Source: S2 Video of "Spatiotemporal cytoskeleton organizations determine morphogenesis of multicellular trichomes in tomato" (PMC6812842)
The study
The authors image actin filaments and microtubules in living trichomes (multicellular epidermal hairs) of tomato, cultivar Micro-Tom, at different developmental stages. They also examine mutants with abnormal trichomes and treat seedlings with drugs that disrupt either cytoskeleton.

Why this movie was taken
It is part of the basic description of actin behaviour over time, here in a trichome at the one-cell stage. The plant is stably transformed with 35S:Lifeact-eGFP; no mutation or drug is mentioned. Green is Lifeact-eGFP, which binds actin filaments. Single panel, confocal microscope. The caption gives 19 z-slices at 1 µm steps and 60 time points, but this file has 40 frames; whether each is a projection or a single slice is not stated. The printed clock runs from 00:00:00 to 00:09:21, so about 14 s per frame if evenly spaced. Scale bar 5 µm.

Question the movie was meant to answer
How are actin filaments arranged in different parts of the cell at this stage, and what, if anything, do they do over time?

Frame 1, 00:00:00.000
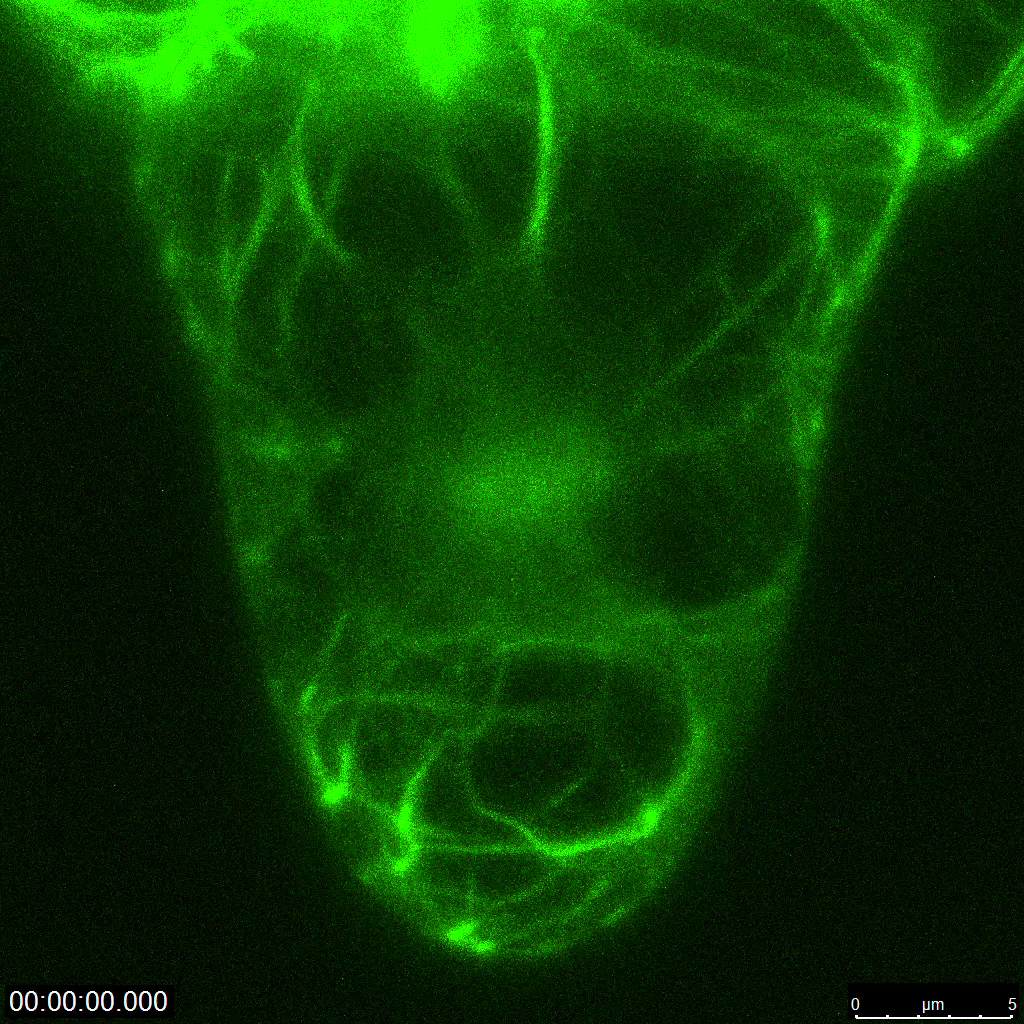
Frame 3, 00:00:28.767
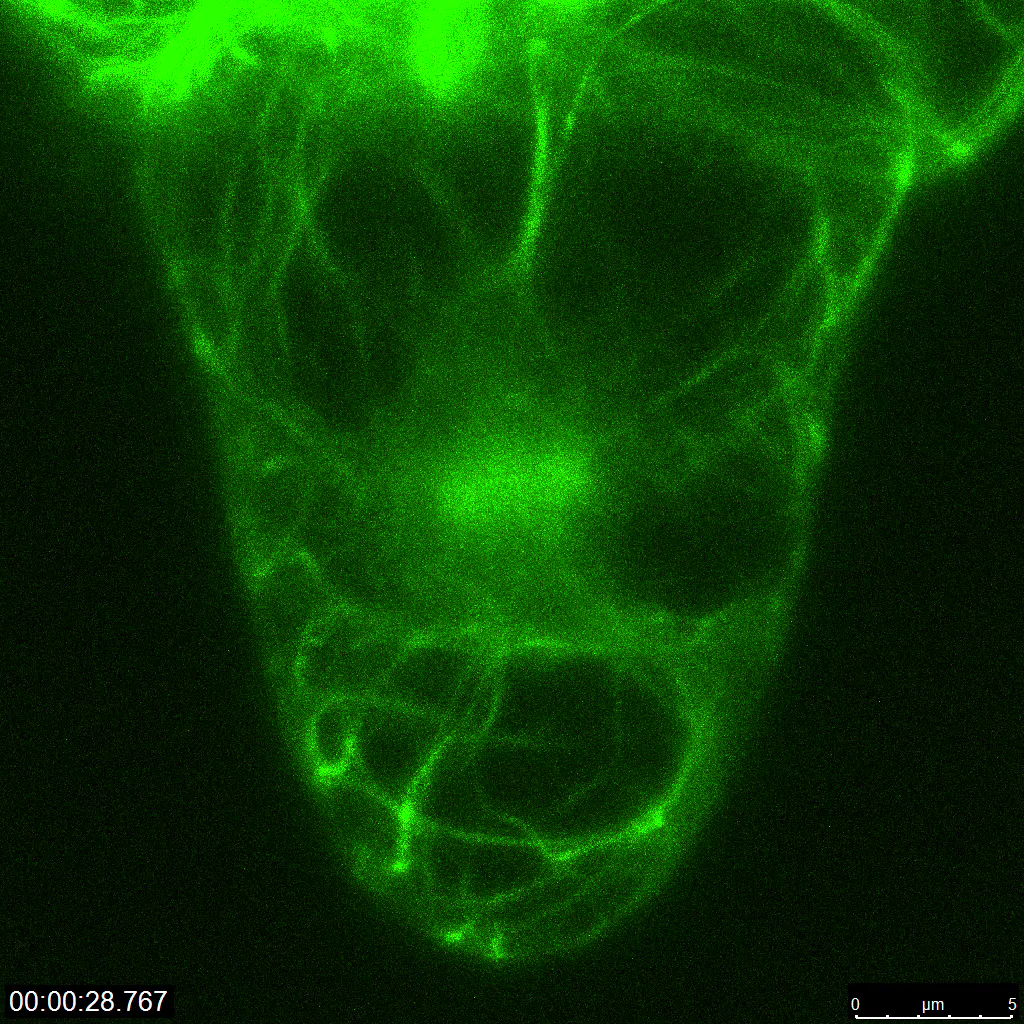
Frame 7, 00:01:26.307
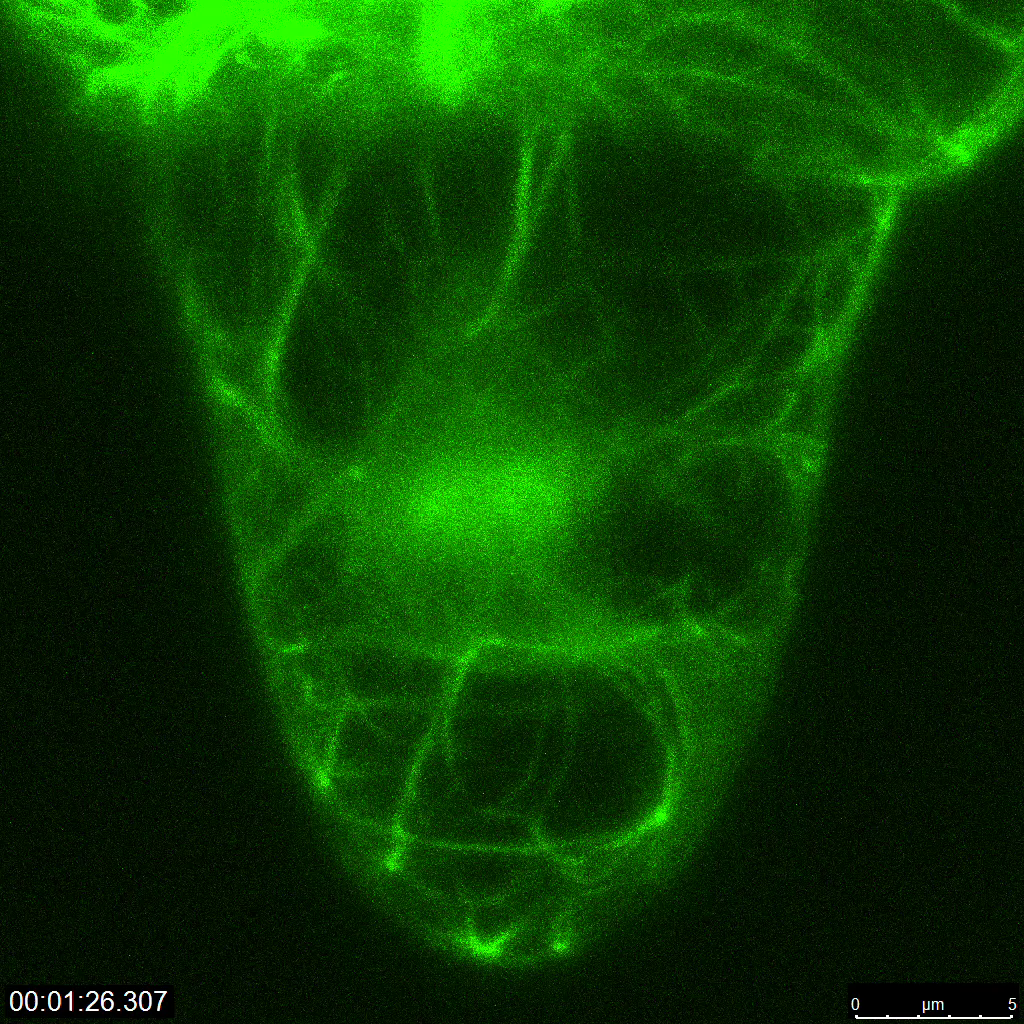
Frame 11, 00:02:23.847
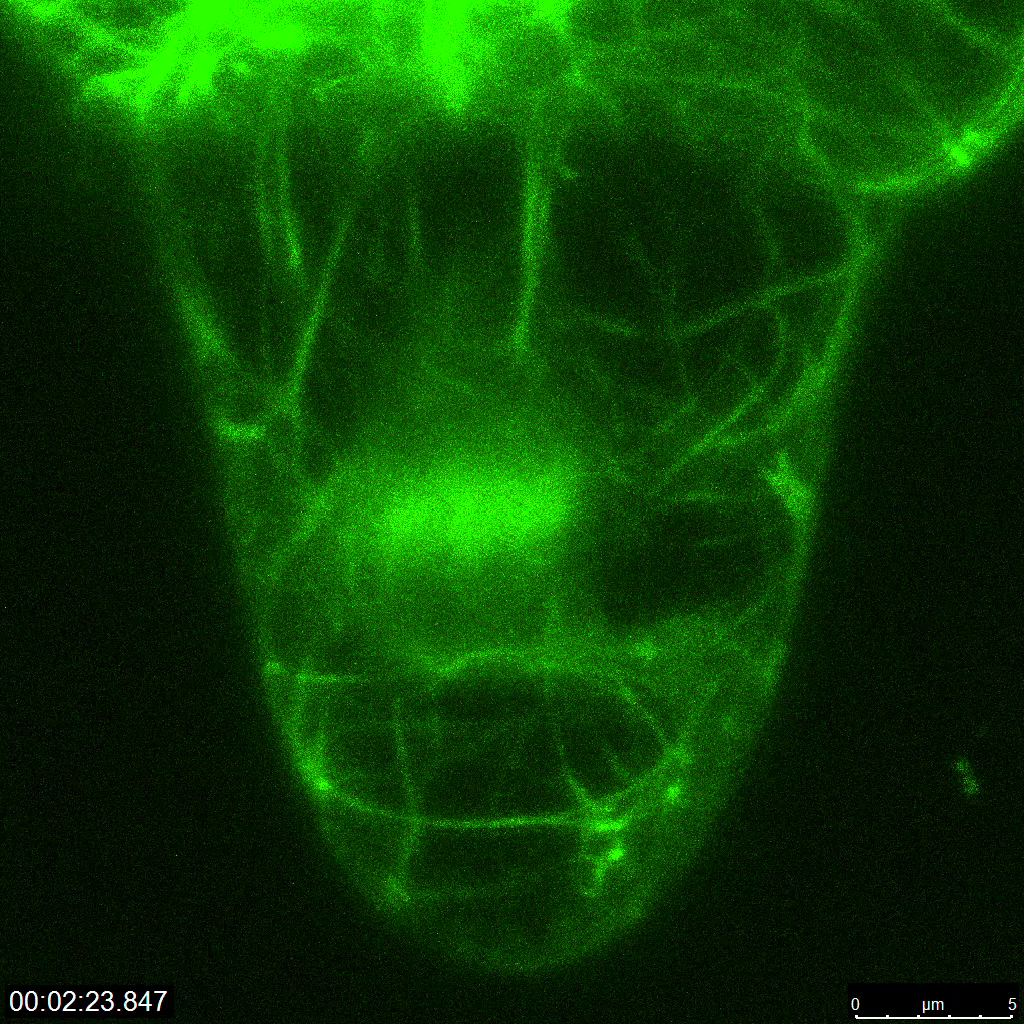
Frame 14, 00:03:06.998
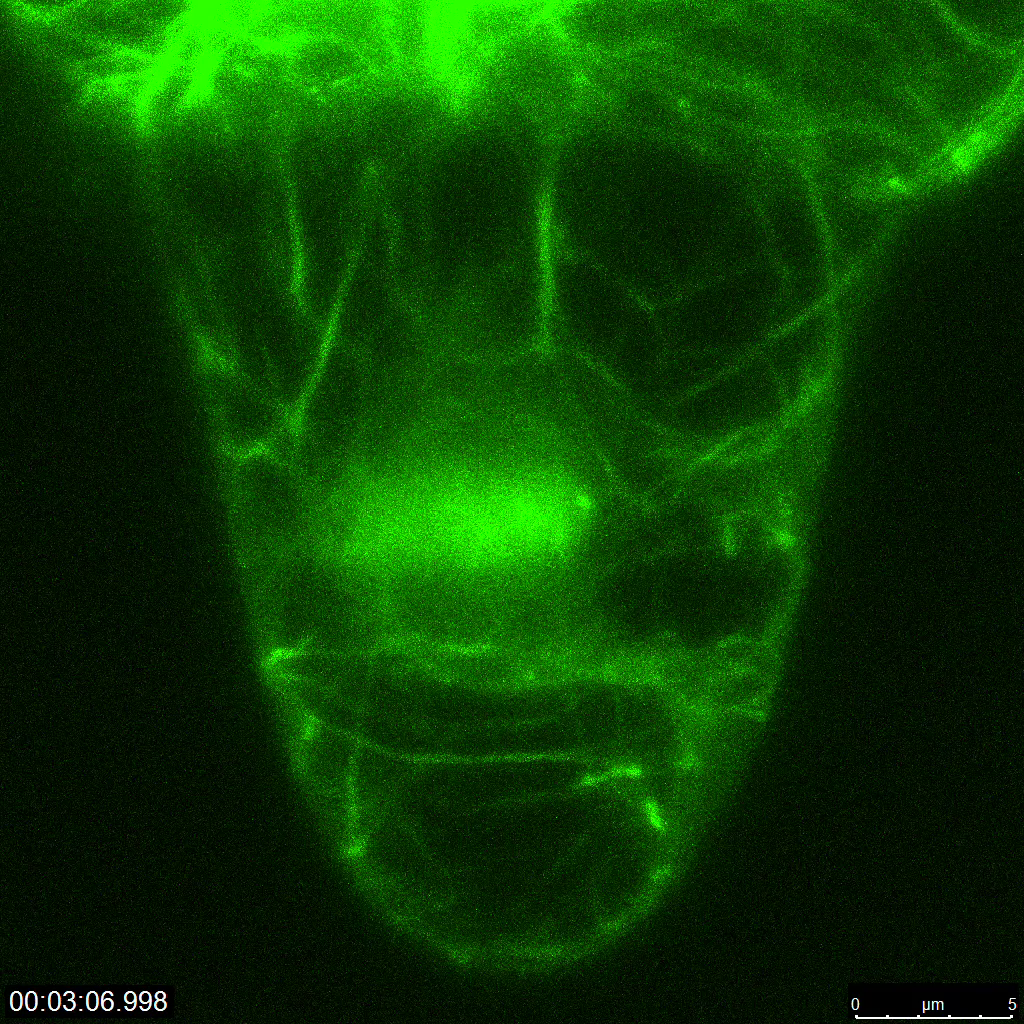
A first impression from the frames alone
The 'one-cell' trichome is probably caught in cytokinesis, with an expanding actin-rich phragmoplast. Seen: a flat, filled bar lies across the cell axis. It brightens until about 2:50, lengthens from about 5 to 11.5 µm by 5:16 with little change in thickness, contacts one flank near 6:00, then stops and fades. Known: phragmoplasts expand outward to the wall, Lifeact labels the phragmoplast midzone in moss (PMC4171706), and the growth of about 1.3 µm/min lies within the cell-plate rates already cited in the notes (PMC2490694). Inference: this cell is making its first cross-wall, so the movie samples a dividing cell rather than the resting actin array the background describes. No plate or nuclei are resolved, so actin-rich perinuclear cytoplasm remains possible.

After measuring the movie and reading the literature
"One-cell" tomato hair probably filmed while dividing
In the one cell filmed, a movie presented as actin in a one-cell tomato leaf hair probably shows that cell dividing: a flat actin-rich band grows across its middle, comes close to one side wall, and fades.

The tests that would settle this cannot be run: there is no microtubule, nuclear or cell-plate marker, no z-stack, and no later footage (40 frames against 60 in the caption). Tests for a ring stage and a two-layered band found neither. What follows rests on one band in one cell.

The movie stands in its paper for actin behaviour in a one-cell trichome. A filled bar lies across the growth axis, with hazy cytoplasm above and below and vacuoles beyond. At half-maximum it lengthens from 4.5 µm to 10.0 µm at 5:16 and 11.7 µm at 7:11, at 1.1-1.2 µm/min, while its thickness stays at 2.4-2.9 µm through frame 29. Contrast against cytoplasm rises to 3.0 and falls to 1.9. The whole frame dims 18% and the band about 46%, so bleaching alone does not explain the fading.

Growth is lopsided. The left gap shrinks from 7.8 to 1.5 µm. The right gap first widens from 7.5 to 8.7 µm, then narrows to about 6 µm, beside a vacuole. The band therefore shifts as well as grows.

The best reading is a phragmoplast, the structure that builds a new wall between daughter cells, at about 83%. Lifeact marks it in moss and tobacco cells, and one-sided attachment is normal in Arabidopsis roots, so the asymmetry alone needs no special cause. Several measurements count against it: growth is about half the speed of BY-2 plates of matched diameter, and roughly linear where theirs follows the square root of time; the right edge retreats at first; no ring or finished wall is seen. Perinuclear cytoplasm squeezed by vacuoles is the main rival, at about 10%. A similar haze in the initiation movie does not expand in the frames sampled.

None of four other movies shows a second case, by eye in sampled frames.

The paper passages found do not mention division in this cell. Fig 3G shows the bright mass unlabelled and Fig 3J omits it. The filaments traced in Fig 3H and 3I come from the same minutes. The statement that one-cell filaments rarely depolymerise and often shift may thus describe, in this example, a dividing cell. Whether such movements are special to division is untested.

Actin phragmoplasts are well known; the nearest paper opened is PMC12058911. What remains new is this probable case in a tomato trichome and how the source movie should be read. The original z-stack and missing time points would be the first test, then Lifeact with tubulin and FM4-64.

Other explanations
1. Actin-rich perinuclear cytoplasm or nuclear Lifeact signal squeezed by moving vacuoles, about 10%. For: surrounding haze, the one-sided shift and early right-edge retreat, and S1's hazy mass. Against: sustained lengthening at constant thickness, plateau near the flank, later fading; S1's mass does not expand in sampled frames.
2. Cytoplasmic strand or sheet gathering by streaming, about 4%. For: the band shifts as well as grows. Against: filled, blurred texture unlike the sharp bundles; smooth lengthening for 7 min; contrast rises then falls.
3. Focus drift through a fixed tilted disc, about 2%. For: cytoplasm beside the band also brightens over frames 1-5 (78 to 98), and z-treatment is not stated. Against: filaments and outline stay sharp; outline length changes by only about 5%. Cannot be closed without the z-stack.
4. Mitotic spindle or preprophase band, under 1%. Against: orientation, filled interior, growth toward the flank.

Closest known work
Nearest: PMC12058911 (opened): Lifeact-RFP, unlike RFP-ABD2, is prominent at the midplane of the early BY-2 division apparatus. Same: probe and filled midplane signal. Differs: suspension cells, early phase, validated markers.
- PMC2490694 (opened): GFP-ABD2 actin with FM4-64 in BY-2. Same: actin gathers near a plate growing over about 10 min. Differs: about twice as fast at matched diameter; plate dye present.
- PMC4171706 (opened): lifeact-mCherry around the expanding moss phragmoplast.
- PMC2684639 (opened): Lifeact-mEGFP at moss phragmoplast and cell plate.
- PMC10355833 (opened): unilateral plate attachment in Arabidopsis root; different markers and tissue.
Left as new: one probable case in a tomato trichome, and the unreported division state of this source cell. Eight searches found no live actin phragmoplast in a leaf trichome; they cover only titles and abstracts of open papers.

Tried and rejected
- Bleaching as sole cause of fading: rejected (base -7%, whole frame -18%, band about -46%). The base may be clipped, so 7% may understate bleaching; the whole-frame value is the safer comparison.
- Ring stage: no convincing central clearing. Two layers with a plate gap: one peak. Both count mildly against, or reflect resolution and projection.
- Clean two-sided growth: not supported; the right edge retreats in frames 1-9.
- Agreement with BY-2 speed: only partial, slow at matched diameter.
- First tip tracking returned a constant row 1009 (threshold below background); discarded, redone.
- Fixed-threshold length: unstable early, not used for rates.
- Splices: no abrupt jump; gradual focus drift not excluded.
- Same structure in S1, S3, S4, S5: not seen by eye in sampled frames.
- Corrections on checking: an earlier draft called edge advance monotonic and BY-2 only "generally faster"; both were too kind to the reading. All 40 calls are spent.

